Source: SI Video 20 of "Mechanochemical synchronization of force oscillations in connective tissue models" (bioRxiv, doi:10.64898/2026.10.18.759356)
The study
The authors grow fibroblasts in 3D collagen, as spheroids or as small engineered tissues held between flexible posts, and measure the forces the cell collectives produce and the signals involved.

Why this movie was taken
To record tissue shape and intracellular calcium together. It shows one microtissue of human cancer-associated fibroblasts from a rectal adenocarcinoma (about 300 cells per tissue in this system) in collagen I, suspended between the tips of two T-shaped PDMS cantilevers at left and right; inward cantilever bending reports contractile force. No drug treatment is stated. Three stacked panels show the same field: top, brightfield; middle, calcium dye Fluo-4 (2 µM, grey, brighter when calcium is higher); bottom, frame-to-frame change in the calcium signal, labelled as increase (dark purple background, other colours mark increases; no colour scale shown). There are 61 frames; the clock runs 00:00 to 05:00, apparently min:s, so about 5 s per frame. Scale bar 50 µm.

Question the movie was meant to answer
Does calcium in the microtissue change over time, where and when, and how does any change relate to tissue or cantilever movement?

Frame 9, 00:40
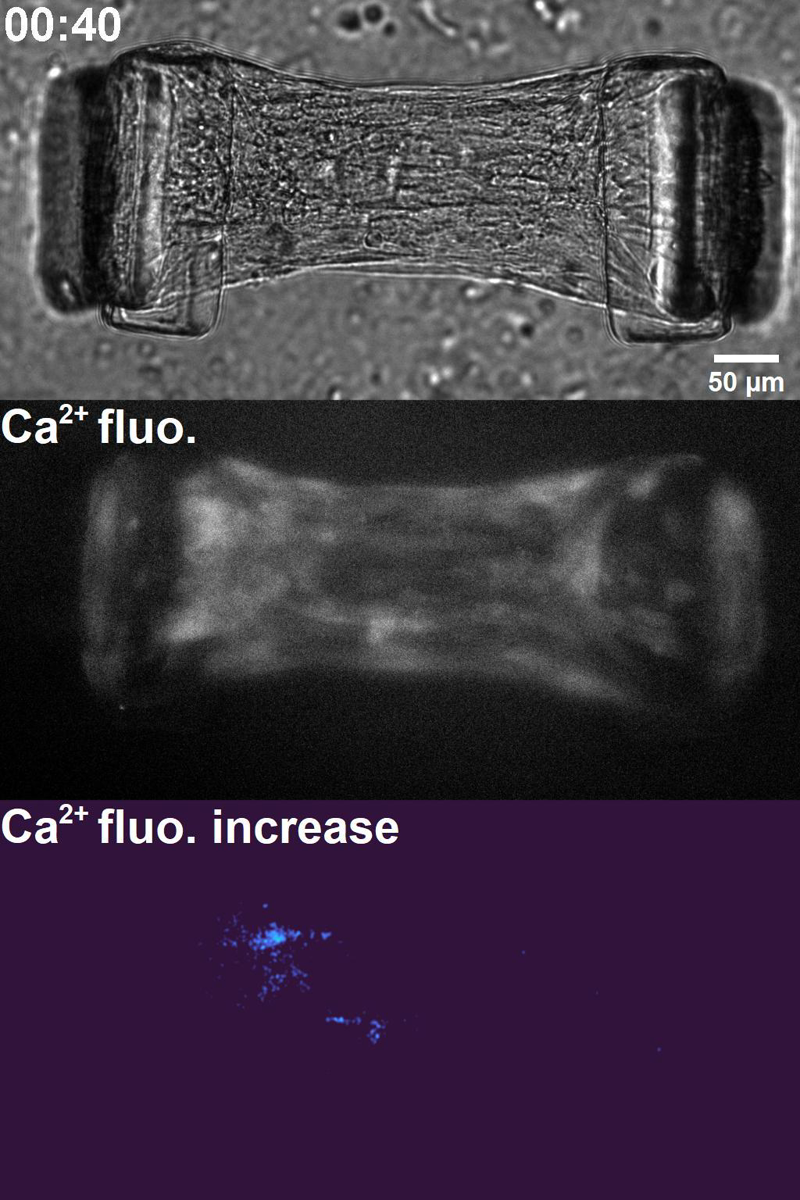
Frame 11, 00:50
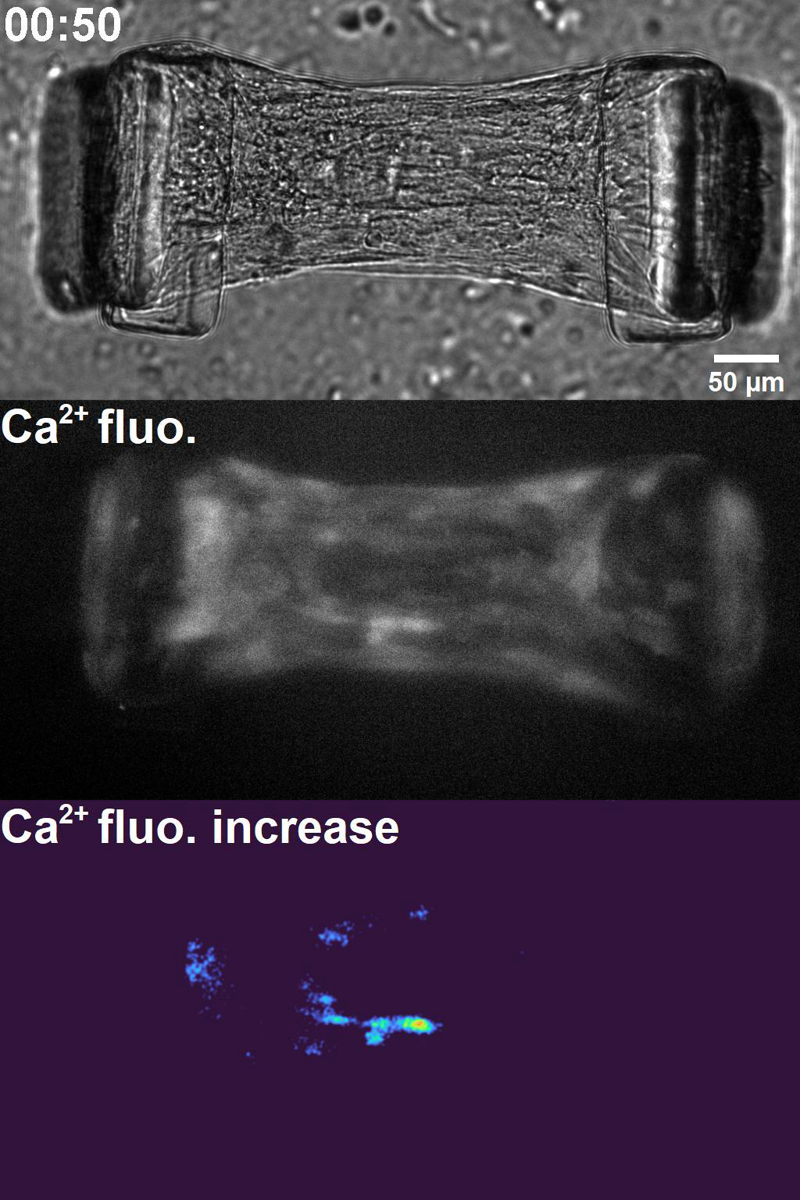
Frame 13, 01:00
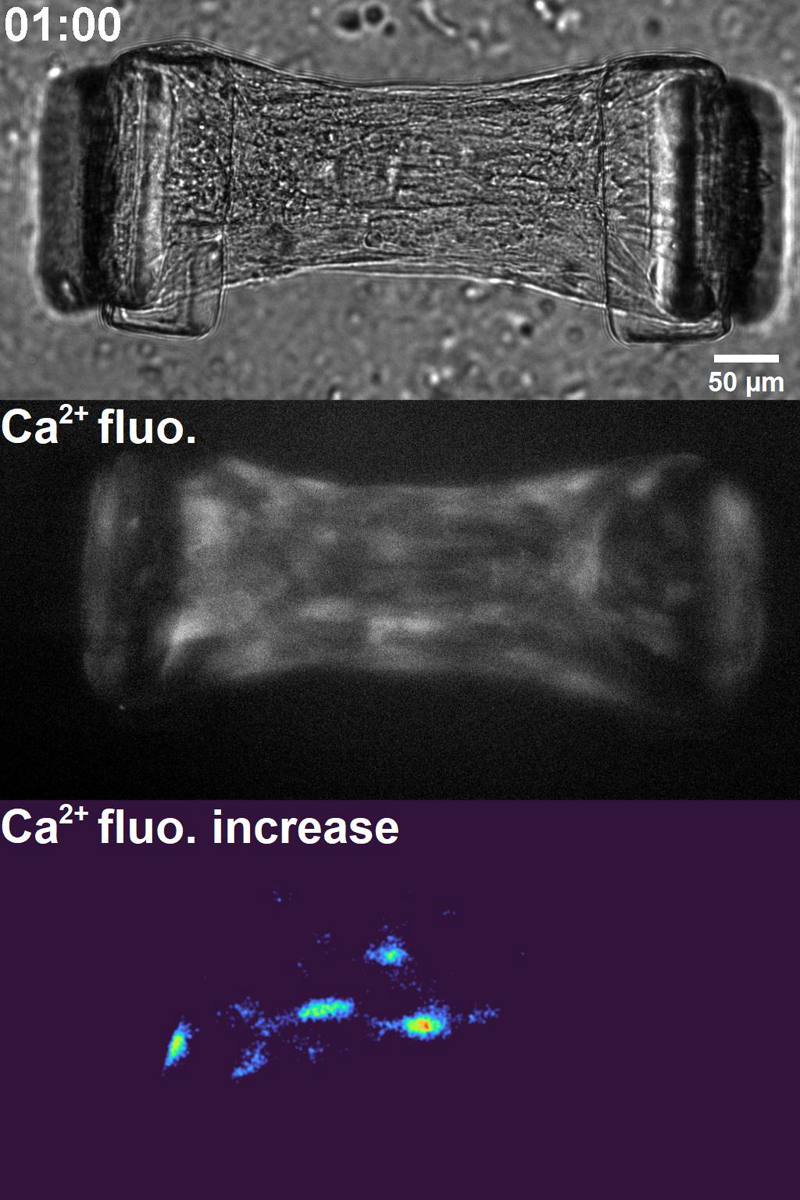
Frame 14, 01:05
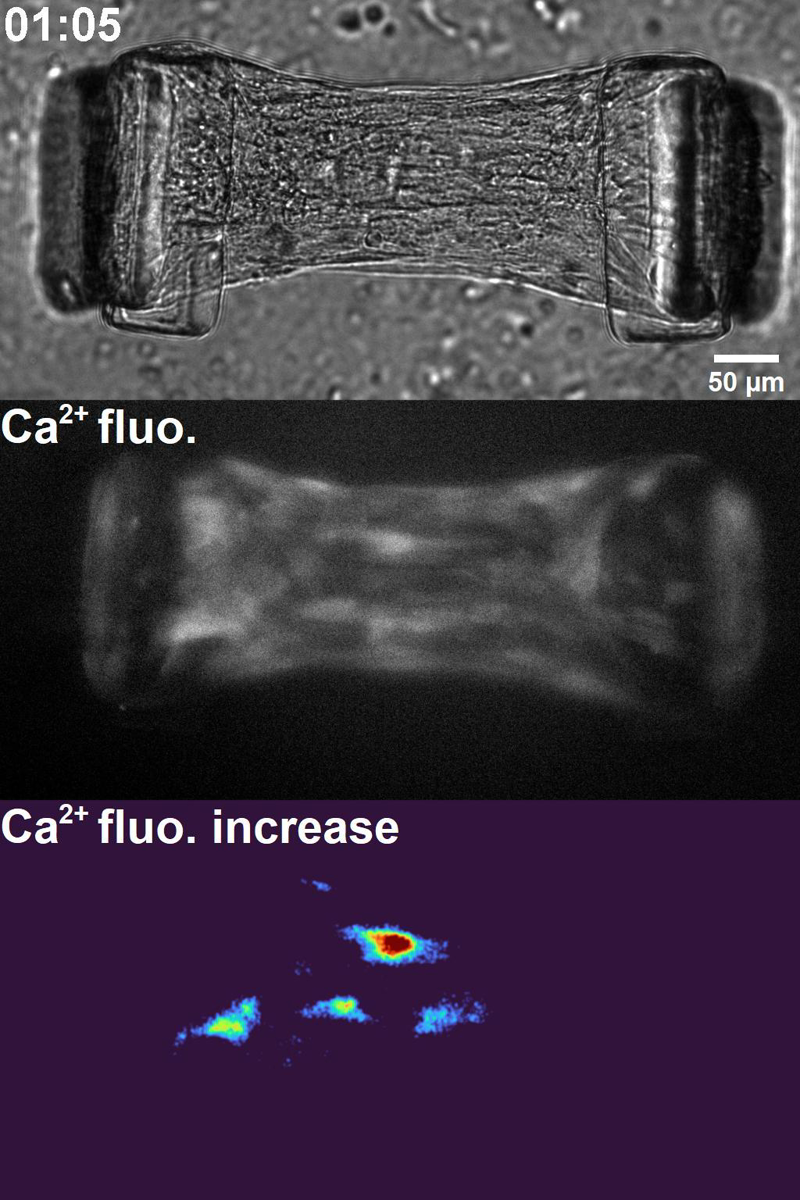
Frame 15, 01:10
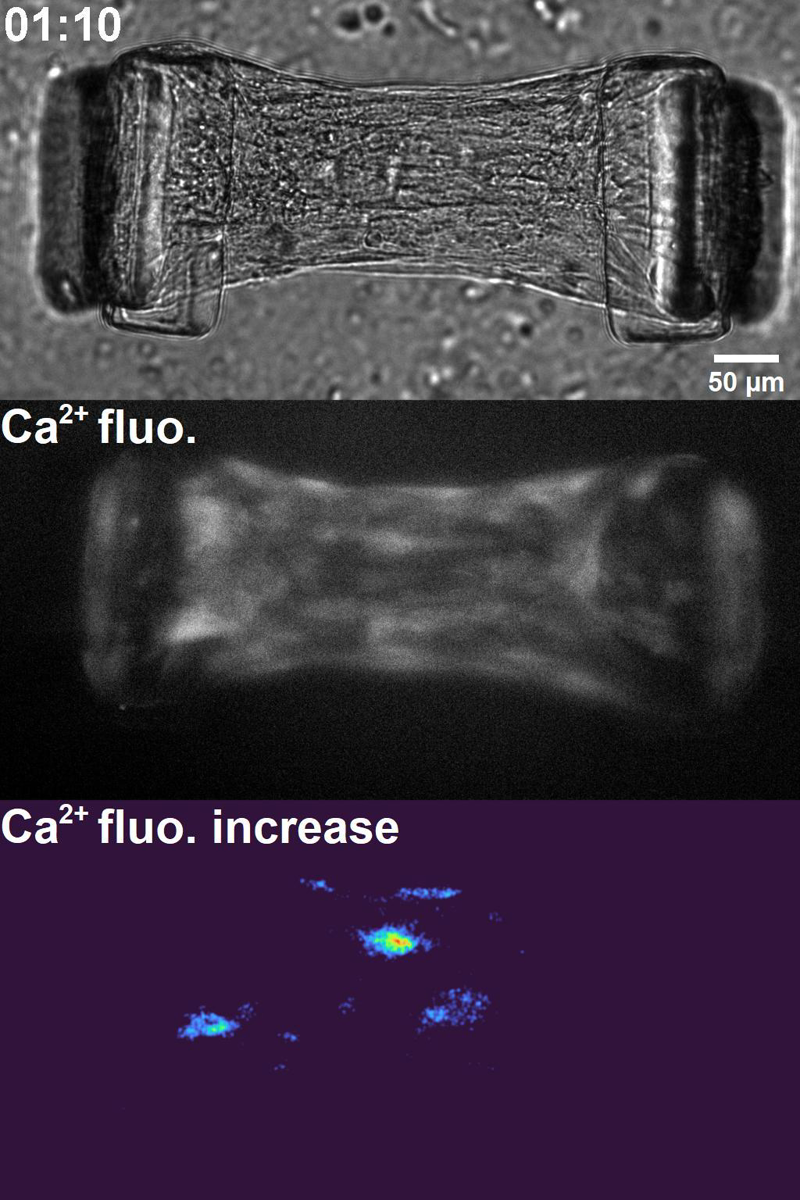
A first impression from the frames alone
One directional pass of calcium firing crosses the whole microtissue at about 3 µm/s, through separate cells with no continuous front. Seen: cell-sized Fluo-4 rises occur in successive axial zones: beside the first post (00:05-00:30), mid-tissue (00:45-01:15), the far half (01:25-01:55), the far anchorage (02:00-02:15) and behind the far post (02:20-02:50). No strong site fires far behind the zone during the pass. Earlier notes put this at roughly 420 µm in 145 s. Brief local shifts run at about 9-13 µm/s. Inference: fast spread within a cell followed by a wait of several seconds before the next cell fires would give both speeds, making the fibroblast strap behave as an excitable medium. The background does not predict a tissue-long ordered sequence. It is one pass in one tissue, so the ordering needs a statistical test.

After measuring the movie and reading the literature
Calcium wave crosses fibroblast microtissue; paper reports it
In one small fibroblast tissue, calcium rises pass in order from one post to the other at about 3 µm/s after a disordered start that also runs backward, and the source paper already reports this wave, its kymograph and its speed in 28 tissues.

Does calcium firing cross this fibroblast strap in order? Mostly. What fails comes first. In the third nearest the first post, 7 sites show no axial order, and 4 of 38 sites fire more than 100 µm behind the leading site, one of them strong (ΔF/F 0.9, 195 µm behind; visible). The start therefore spreads backward along the lower edge, or there are two starts. A single one-way pass is too strong a description. The claimed jump-and-wait movement between cells could not be tested: frames are 5 s apart, the image is blurred, and my front tracker failed.

What holds is the larger pattern. All 38 strict sites together give a position-time correlation of 0.94, against 0.64 at most in 10,000 shuffles. Merging neighbours into 24, 19 or 13 groups, changing the onset criterion and dropping the brightness correction leave it at 0.93-0.95. The upper half is very ordered (0.99, 22 sites), the lower half less so (0.77, 16 sites). Speed is 3.2-4.0 µm/s overall, and 2.8-3.2 µm/s after 65 s. Small smooth motion and steady brightness rule out the usual artefacts. This is one wave in one tissue.

Amplitude does not fall with distance, which suggests that cells relay and renew the signal. That, and excitable-medium behaviour, are inferences; coupling route and cause are untested. Timing does not settle cause: tissue in the far half moves inward before its own calcium rises, while the paper finds the force peak about a minute after the calcium peak.

The source paper already reports the wave. The text describes it, Fig. 7d shows it, and Extended Data Fig. 20 gives a matching kymograph and calcium speeds in 28 microtissues, median near 3.1 µm/s. Drug tests of calcium supply, connexins and Piezo1 were on spheroid force, without calcium imaging. A cochlear study that I opened has spontaneous connexin-dependent waves at 1-3 µm/s over up to 500 µm, so the kind of event is known.

What remains is small: a backward branch near the start, and one restart at the same site after 4.4 min. The restart is just below the 5-15 min force period of these microtissues, so it may simply be the next pulse, and it already shows in the paper's kymograph. Scored low: a real, ordered wave that the authors have reported.

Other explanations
1. Chance ordering of independent firing: against, shuffles in all 11 variants run (p 0.001 or less) and 28 tissues in the paper. Under 1%.
2. Motion or focus change: against, motion at most about 1.5 µm and smooth, while rises are cell-sized and reach ΔF/F 1.2. About 2%.
3. Stretch or strain leads calcium: for, far-half movement precedes far-half calcium and strain speed matches calcium speed, ns; against, the paper's force peak lags its calcium peak by about 1.1 min. Open, about 30%.
4. Diffusing messenger from one source: against, no loss of amplitude with distance. Simple diffusion about 5%; relayed ATP about 15%. Untested.
5. Fast within-cell spread plus seconds of waiting between cells: untested; 5 s frames and blur are too coarse and my front tracker failed.
6. Two independent starts near the first post instead of one start with a backward branch: not excluded.

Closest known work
Nearest: the source preprint PMC13738475 (opened by DOI; figures): same wave, kymograph and speed. What is left as new is only the backward branch near the start and the onset statistics, both from one wave. PMC6312409 (opened): spontaneous slow calcium waves in adult mouse cochlea at 1-3 µm/s, up to 500 µm, about every 10 min, blocked by connexin blockers and not by apyrase; same kind and speed, epithelial supporting cells, no force. PMC6299091 (search abstract only): Cx43-dependent synchronised calcium oscillations in feather mesenchyme. PMC3848849 (search abstract only): bradykinin calcium signals in human subcutaneous fibroblasts through ATP release.

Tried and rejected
A loose site picker (57 sites, rho 0.54, p 0.0002) included crop-edge and dim-rim sites and was replaced. It is weaker than the strict result. A front tracker for jump-and-wait movement was noisy and non-monotonic; the 9-13 µm/s local speeds were not confirmed. The spheroid sector kymograph gave no speed (its last frame is an outlier and was not removed). The restart as 'far sooner than the force interval' was dropped after Extended Data Fig. 3.

